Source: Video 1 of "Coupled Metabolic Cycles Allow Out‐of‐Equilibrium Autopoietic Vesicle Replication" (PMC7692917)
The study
The authors make a two-tailed synthetic surfactant (7) from a water-insoluble thiol (6) and a water-soluble disulfide (2), and study its aggregates and how they form and break down under a chemical fuel. There are no cells or organisms.

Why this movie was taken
It is part of characterising the aggregates. Neat surfactant 7 was dissolved in buffer (for the related still-image data, 200 µM in 0.5 M TRIS, pH 9; not stated for the movie) and viewed by label-free interferometric scattering microscopy (iSCAT) at the glass-water interface. Single panel, greyscale ratiometric contrast, bar from -0.03 (black) to 0.03 (white). Particles binding non-specifically to the glass appear as dark circles; contrast scales with particle mass and so, indirectly, with size. Bright spots are not explained in the text. Frame interval and scale are not given; about half of the 800 frames are duplicates.

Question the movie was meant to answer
What do aggregates of 7 prepared this way look like as they bind to the glass, and how do their contrasts compare with one another?

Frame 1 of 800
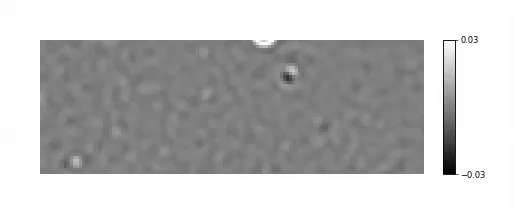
Surfactant 7 carries two hydrophobic tails on a water-soluble head, a shape that in other amphiphiles favours bilayers over small micelles, and the companion movie calls its reaction-formed aggregates vesicles. Here neat 7 has been dissolved in buffer, so its molecules have assembled without the thiol-disulfide reaction or the fuel. Aggregates diffuse in the water, and some meet the glass and stick non-specifically. Their scattered light interferes with the reflection from the glass, giving contrast that grows with aggregate mass. The experiment asks what these aggregates look like on landing and how widely their masses vary.

Aggregates are already exchanging with or shifting on the surface. One faint dark spot, just above the background, fits a small aggregate that has recently bound. A stronger dark spot touching a bright one suggests an aggregate that moved a short way along the glass, vacating one site and occupying the next. A weak isolated bright spot may mark an aggregate that left or lost signal, because ratiometric imaging shows change and cancels whatever stays put; in iSCAT of another vesicle system, contrast of the two signs was read as binding and unbinding (PMC11240260). The saturated bright patch cut off by the field's edge is more likely the ring of an aggregate landing just outside. The unequal contrasts hint at mixed sizes, but a single frame cannot separate mass from partial binding or motion.

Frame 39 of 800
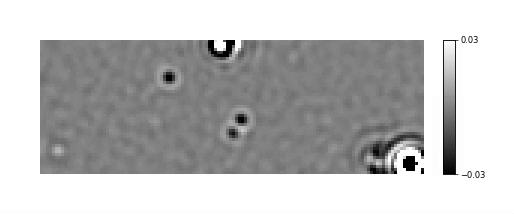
Aggregates of 7 are binding the glass one after another, and unequal dark contrasts indicate a broad range of masses. Some landings are weak, others reach the end of the scale with a strong surrounding ring, which comes from interference and is not a membrane. Each landing signal lasts only about ten frames, then cancels although the aggregate may stay. Strong landings at the upper edge, left of centre and lower left have already gone, leaving at most faint bright spots at or near their sites, so most of their mass probably stays attached. I would therefore treat bright spots as motion or partial loss as readily as departure.

Two far heavier aggregates bind at the upper and lower-right edges, with saturated rings and extra fringes. Both follow drifting, lobed material that flickers between bright and dark close to the landing site, so clusters near the glass may have delivered them, though chance arrival is possible. The upper one has already flipped from dark to a bright centre at the same site, probably because it shifted or lost signal after binding. The lower-right one is still at full strength, with a smaller, irregular neighbour.

Three compact spots lie mid-field and toward the upper left; one has just landed beside its neighbour. Touching spots do not establish fusion.

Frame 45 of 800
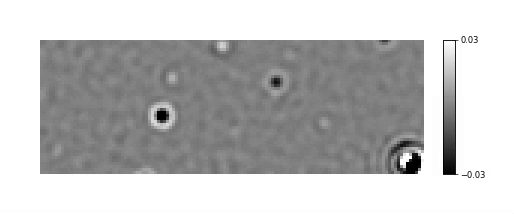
Aggregates of 7 keep arriving at the glass, and those already there settle into the unchanging background. The mid-field pair fades one member at a time, leaving almost no bright mark, so both probably remain attached and are cancelled; nothing indicates that they fused. The upper-left aggregate behaves differently: its dark signal gives way to a weaker bright spot, slightly offset, suggesting a small shift or partial loss rather than full departure.

Two newcomers have bound. The left one darkens over successive frames until it saturates, while the one right of centre stays weaker, again pointing to unequal masses. The darkening probably reflects the comparison window filling after landing, not growth, though a second arrival at that site is possible. Mass is therefore best judged from a landing's peak.

The two heavy edge aggregates go on changing after they bind. The upper one shrinks from a saturated bright centre to a weak bright spot. As the lower-right one's landing signal ends, about ten frames after it began, bright and dark halves remain, so it probably moved sideways at some point since landing. Its smaller neighbour was bright first, then dark at nearly the same place, and is now gone; that fits material that came close to the glass and left again.

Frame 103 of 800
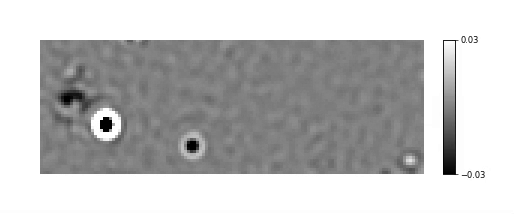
Aggregates of 7 keep landing at scattered, mostly fresh sites in an irregular sequence, as expected for chance encounters with the glass. One more saturating landing on the right follows the earlier ones, then arrivals nearly cease, before a pair, a mostly modest group and now two strong landings on the left. Most vanish with little or no bright mark, so they probably stay attached. One site from the earlier mid-field pair does turn bright some twenty frames after its landing, fitting partial loss or a shift.

The heavier newcomer on the left follows lobed, ringed material that turns strongly bright beside its landing site. That place has now turned dark, as expected when material visits the space near the glass and then leaves or moves on. A cluster may have delivered the heavy aggregate, as at the two edges earlier, but nothing shows the transfer. The newcomer saturates even its ring, while its neighbour's ring stays within scale; the rings suggest unequal masses, though the neighbour may not have peaked.

At the lower-right corner, the heavy aggregate's site becomes a bright spot that fades slowly over some thirty frames, then strengthens again. One departure should leave only a brief mark, so repeated shifts, shape change or gradual loss of material seem likelier, though the movie cannot distinguish these.

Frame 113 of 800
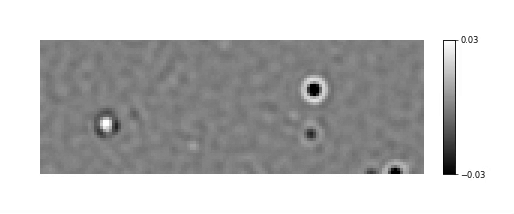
Aggregates of 7 bind fresh sites on the right while the two strong left-hand landings finish their signal. The smaller of those two first strengthens until its ring also reaches the end of the scale, then fades to a faint bright trace. The other still seems heavier, given its wider bright ring and more extensive outer fringes.

That heavy aggregate's centre turns lopsided before its signal flips to a compact bright spot with a weak, uneven dark rim. A full departure should mirror the landing, with a saturated dark ring, so most of the aggregate probably stayed attached. A slight shift, flattening against the glass or partial loss could explain the remainder.

On the right, one newcomer strengthens and keeps a saturated centre, while the one below it emerges later and remains weaker, though it may not have peaked. Two more appear at the lower edge, cut off by the field. The irregular dark patch fades within about ten frames of the bright one it replaced. Its two signs are the arrival and the removal of the same material, so it probably hovered near the glass and never settled as a stable landing at that spot.

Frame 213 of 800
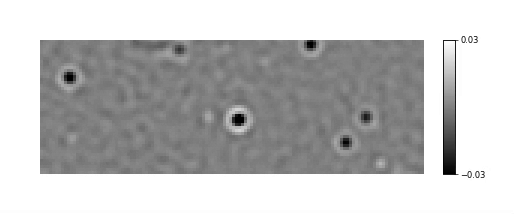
Aggregates of 7 keep binding the glass and, once attached, many go on changing. The left-hand aggregate's bright signal persists from the previous frame, weakening with small revivals and outlasting many complete landing signals. A single departure or hop should give one brief pulse, so its contribution probably keeps falling at a slowing rate. Other heavy landings also leave bright spots that last a while. Flattening would fit, as adsorbed lipid vesicles deform on solid supports in other work (PMC2680641), but slow loss of material or changing height above the surface could look alike.

Three aggregates clearly shift, each giving a strong bright-dark pair. Two do so as their landing signals end, in mid-field and at the lower right. The third lies left of centre, at the site of a heavy landing about 180 frames earlier that had cancelled into the background. That aggregate had therefore probably stayed bound, unseen, until it moved. The strong spot now beside the mid-field site is probably a new arrival, because a long hop should leave a stronger bright mark.

After a sparse spell, six landings of unequal contrast are visible together, consistent with random arrivals of mixed mass, though some may not have peaked.

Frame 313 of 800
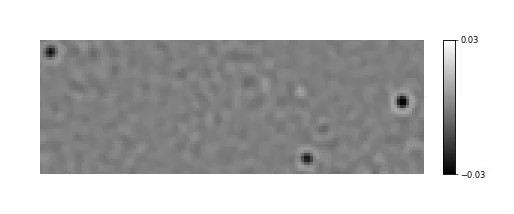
Aggregates of 7 keep landing at random, and the heaviest differ in what they leave behind. One near the left edge saturates centre and ring, then leaves a weak bright spot at the same site. One in the lower right ends in a strong bright spot there that fades over some fifteen frames, too long for a single departure. One in the upper right first gives a saturated bright-dark pair and then a weak bright spot, so it shifted along the glass before settling. A fourth, on the right, is about as strong but cancels with almost no mark. All four therefore probably stay attached, and most lose a little signal by flattening, shedding material or moving. Most lighter landings vanish without a trace, but they could lose the same fraction unseen beneath the background.

The left-hand site turns faintly bright, sinks into the background, then brightens again, so one smooth flattening, which I favoured earlier, cannot explain every case; stepwise change or renewed movement fits better.

Arrivals drop from six visible to a single one, recover to three strong landings close together on the right, thin out again, and now stand at three clear, unequal landings, with no sign of a steady trend.

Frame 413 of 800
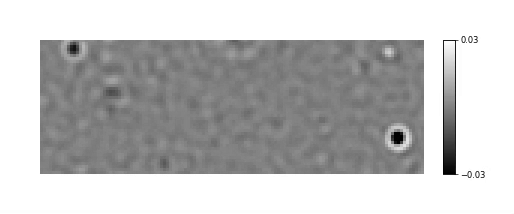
Aggregates of 7 keep binding fresh sites, and one reveals that it had stayed attached all along. Right of mid-field, the heavy landing that cancelled almost without trace about 110 frames earlier suddenly gives a saturated bright-dark pair at the same site. It lasts one comparison window, so the bound aggregate moved slightly along the glass and then stopped. Cancellation therefore hides attached aggregates and does not mean that they left.

The heaviest new landings, at the right edge, the lower-left edge and the upper right, saturate centre and ring with outer fringes. The upper-right one ends in a bright-dark pair and then a bright spot that fades and revives, and persists now; a shift followed by gradual loss or further movement would explain it. Nearer mid-field, a lighter landing later leaves a weak bright-dark pair, while two successive ones on the left vanish without a clear mark.

Two irregular patterns near the upper edge turn bright, then dark in almost the same shape. Such mirrored signs fit clusters that come close to the glass and leave within some ten frames, not stable landings. The two strongest current arrivals remain unequal, but the one in the upper left has only just appeared, so their masses cannot yet be compared.

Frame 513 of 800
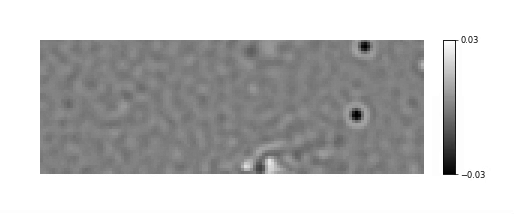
Aggregates of 7 keep binding the glass, and one of them probably detaches. Left of centre, where the previous frame showed only background, a saturated bright spot with a complete dark ring appears, then disappears. It mirrors a landing seen at the same site about 340 frames earlier, with a ring only about 15% weaker, so an aggregate hidden by cancellation probably left nearly whole. A landing of similar strength begins at the same moment in the upper right, so a long hop cannot be excluded.

Mass and aftermath broadly agree. The upper-left landing, which grew heavier than the lower-right one, ends in a bright-dark pair and then a slowly fading bright spot, fitting a shift with partial loss. The lower-right one leaves only a weak bright spot, and the still lighter upper-right landing almost none. At the upper edge, a landing strengthens until its ring saturates, through window filling or a second arrival at nearly the same site.

An irregular patch and later a broad, softly ringed spot pass by; the ringed spot is bright, then dark at one place, as expected for material that approaches the glass and leaves. The lower-edge pattern, with bright and dark lobes and curved fringes, probably marks a moving cluster. The two clear current landings have similar contrasts, but their clipped centres prevent equating their masses.

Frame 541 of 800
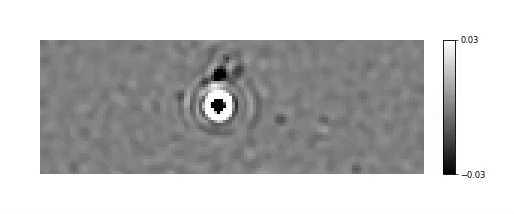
A very heavy aggregate of 7 has probably just bound near mid-field, outweighing the ordinary arrivals. Its saturated centre, broad saturated ring and several concentric fringes replace near-background within a few frames. Its nearly round pattern suggests something compact at the glass, though only its persistence could confirm binding.

Before this, the lower-edge cluster kept moving: its lobes brightened, flipped to dark, then gave way to faint, soft rings. A similar lobed pattern next appeared in the upper middle and rearranged beside the eventual landing site. One cluster may have drifted across, lifting slightly from the glass, and then attached or released the heavy aggregate. A second cluster and an independent arrival are equally possible. The dark spot touching the new landing could be another part of that material; nothing shows fusion.

Lighter aggregates meanwhile bound in unequal sizes at the lower edge, upper left and right. The two earlier landings faded without clear bright marks, so they probably remain attached.

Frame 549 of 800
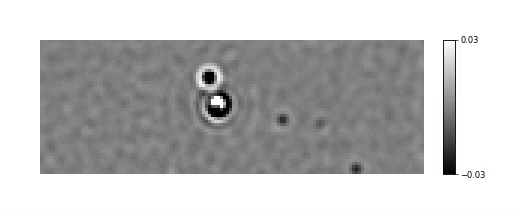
The very heavy aggregate of 7 has bound the glass, because its saturated signal held at one site before changing there. That signal now reverses: a bright centre, displaced toward the neighbour, sits above a thick dark crescent, and the bright ring turns dark. Full departure should mirror the landing concentrically, with equally wide fringes. This lopsided, weaker pattern instead suggests that much of the mass remains but has shifted away from the neighbour, perhaps while flattening, changing height or losing material.

The irregular dark material above it is gone. It overlapped the place where the lobes had been bright shortly before, so at least part of it probably recorded the cluster leaving that spot rather than a second binding. Beside its place, a compact, round dark spot with a strong ring marks a separate landing, or part of that material settling. Release from the heavy aggregate is possible but not shown; nor is fusion.

Two lighter aggregates, right of centre and at the lower edge, strengthen to saturation and then fade together. Their matched timing supports the comparison window filling and emptying after nearly simultaneous landings, rather than growth and shrinkage. A weaker newcomer appears farther right.

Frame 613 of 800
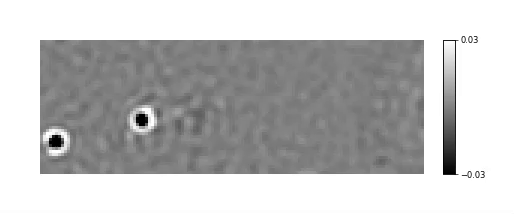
The very heavy aggregate of 7 probably stays attached and goes on changing slowly. Its lopsided reversal gives way to a compact, nearly concentric bright spot at the same site, which weakens, lingers while other landings come and go, and is lost in the background only some fifty frames after the reversal. One departure or sideways hop should not last that long, so continuing flattening, a changing height above the glass or gradual loss of material fits this later phase better. The neighbour above it leaves only a faint bright spot that soon fades, so most of its mass probably stays too; the pair never visibly fuses.

Loose material passes close by on the left. A broad, ringed spot beside the very heavy aggregate turns bright, then dark at nearly the same place, and weaker mottling drifts on from there. Like the earlier clusters, it probably approached the glass and left without settling.

Arrivals remain irregular: several unequal landings, a near-empty spell, then a strong one. Weak mottling follows close to its site, just before one of the two current landings appears alongside. Both of these, at fresh sites on the left, saturate their centres and rings. The one nearest the edge has the slightly larger dark centre and may be heavier, unless its companion has yet to peak.

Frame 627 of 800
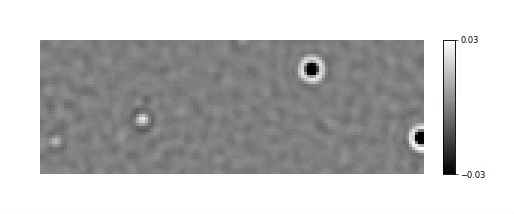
Two heavy aggregates of 7 finish landing on the left and probably stay attached, then each loses a little signal. The one farther from the edge strengthens into a wider saturated ring with extra fringes, so it is probably the heavier; my earlier ranking by dark-centre size was premature. Its neighbour's ring stays notched on the outer side, and when the main signal cancels, a small dark streak is left there, perhaps from a lighter, later arrival or slight rearrangement. Both sites then become compact, nearly concentric bright spots, the brighter where the landing was stronger. Flattening or partial loss fits this better than sideways shifts, with heavier aggregates losing more in absolute terms.

On the right, a lighter aggregate binds, gains a bright partner alongside, and vanishes without clear trace. A slight shift after landing is likely, though a separate departure is possible. Two more landings then appear, in the upper right and at the right edge, both still strengthening, so their masses cannot yet be compared.

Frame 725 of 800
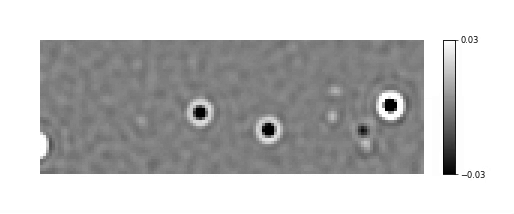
Aggregates of 7 keep binding fresh sites, from barely detectable ones to landings that saturate centre and ring. Four light ones bind in quick succession below mid-field, three almost in a row, then vanish without trace; lacking bright partners, they look like separate arrivals, perhaps shed by one cluster, rather than one aggregate hopping.

Four strong landings (left, upper edge, later upper right and lower right) each leave a weak bright spot at the same site, fitting retained aggregates that flatten or lose some material. A lighter aggregate binds close beside the lower-right one, so the dark spot and its bright partner there are two neighbours, not one aggregate that moved. Two others, in the upper left and at the lower left, do shift: their landing signals end in strong bright-dark pairs. Left of centre, the older bright site fades and faintly reappears, favouring intermittent change.

Of today's arrivals, the rightmost is probably heaviest if all have peaked. The bright patch cut off at the left edge is probably the ring of a landing centred outside the field.

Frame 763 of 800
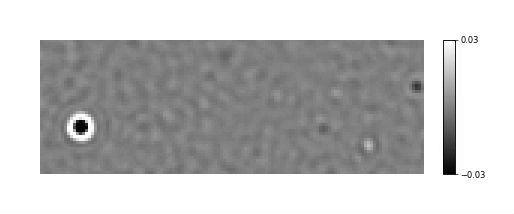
Aggregates of 7 keep binding, while one already on the glass abruptly rearranges. The lower-right bright spot outlasts the dark signal of its lighter neighbour and weakens over some twenty frames, as expected for an attached aggregate slowly losing signal. It then becomes lopsided and gives a saturated bright-dark pair before returning to a weaker bright spot. The aggregate probably moved slightly along the glass, away from the right edge, and then stayed there, since no reversed pair follows. Slow loss and sudden shifts can thus occur at one site.

The heaviest earlier landing, on the right, leaves a bright spot that fades slowly; the two lighter ones leave little trace.

New landings range from barely visible to saturating. The heavy one now at left sits almost where a light aggregate bound earlier. Its much stronger signal suggests a second arrival, perhaps by chance, but contact between the two is not shown.

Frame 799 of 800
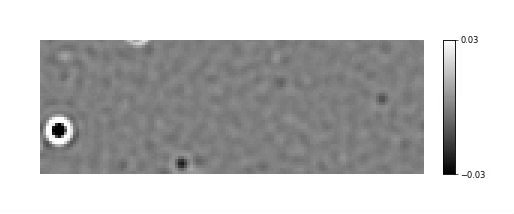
Aggregates of 7 keep binding the glass to the end, with no steady change in rate: new landings, a near-empty spell, then fresh arrivals. The heavy left-hand aggregate probably stays attached, because its signal gives way to a bright spot at the same site that weakens gradually. The strong upper-left landing likewise leaves a weak, lasting bright spot, again fitting flattening or slow loss. The lower-right site that shifted suddenly fades into the background, so its change has slowed or stopped.

One light aggregate on the right behaves differently. The weak dark spot I counted as a new landing turns bright, then faintly dark, then faintly bright at one place. Probably it is loosely held and moves toward and away from the glass, though repeated binding and release could look alike.

The last arrivals span light spots to a landing that saturates centre and ring. The movie therefore shows compact aggregates with a broad spread of masses, whose upper end is clipped, and whose internal structure it cannot reveal.

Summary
Surfactant 7 has two hydrophobic tails on a water-soluble head. Its molecules have gathered into aggregates in buffer, without the thiol-disulfide reaction or the fuel. The aggregates diffuse, meet the glass by chance and stick non-specifically. Ratiometric contrast reports change, so a landing darkens, peaks and cancels within about ten frames even if the aggregate stays.

Times are frame numbers because the real interval is unknown. Roughly 220 concentric landings occurred, irregularly and mostly at fresh sites: 119 began in the first half and 104 in the second, not a clear trend. Few of the lightest left a bright mark (about 1 in 10), while most of the heaviest did (16 of 18 away from the edges), suggesting flattening, partial loss or small shifts. Several show that cancelled aggregates were still bound: those that landed near frames 19 and 253 shifted at the same sites near 201 and 367. One that landed near 87 gave a complete reversal there near 427, fitting detachment after about 340 frames. Lobed clusters repeatedly came near the glass and left, turning bright and then dark. Very heavy aggregates bound near 35, 107, 541 and 617; the one at 541 changed lopsidedly by 549, then slowly. Fusion was never shown.

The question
The movie answers partly. Bound aggregates of 7 appear as compact, round dark spots, the stronger ones ringed by interference (frames 113, 513, 613, 799). Their contrasts differ widely: frame 799 holds faint spots, an intermediate one at the lower edge and a landing on the left that saturates centre and ring. The landings at 107, 541 and 617 are the heaviest fully in view, judged by saturated area. Some of the spread in any frame reflects landings caught before or after their peak, but landings followed through their peaks also differ. More than half of the dark signals reach the end of the scale, so neither the full range nor exact ratios can be read. Size is only indirect, and spots this compact cannot distinguish vesicles from other aggregates.

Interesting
1. Many heavy aggregates leave bright spots that outlast a landing signal, as after frames 113 and 549. They may flatten, as adsorbed lipid vesicles deform on solid supports (PMC2680641), shed material or change height. I am fairly confident of slow change, not of its cause. Non-ratiometric iSCAT against a fixed reference, with a membrane dye and an encapsulated dye, could separate these.

2. Lobed clusters appear just before and beside very heavy landings near frames 29, 35, 103 and 539. Clusters might deliver or release aggregates at the glass. I am unsure: most strong landings had no such forerunner, several clusters passed without one, and over all landings the link was not clearly stronger for heavy ones. Faster, wider-field tracking at several dilutions would test it.

3. Near the end, one light aggregate on the right alternates twice between dark and bright at one place. It may be loosely tethered, or binding and release may repeat there. Confidence in the cause is low, given its weak signal. Longer tracking of single labelled aggregates, on bare and passivated glass, would help.

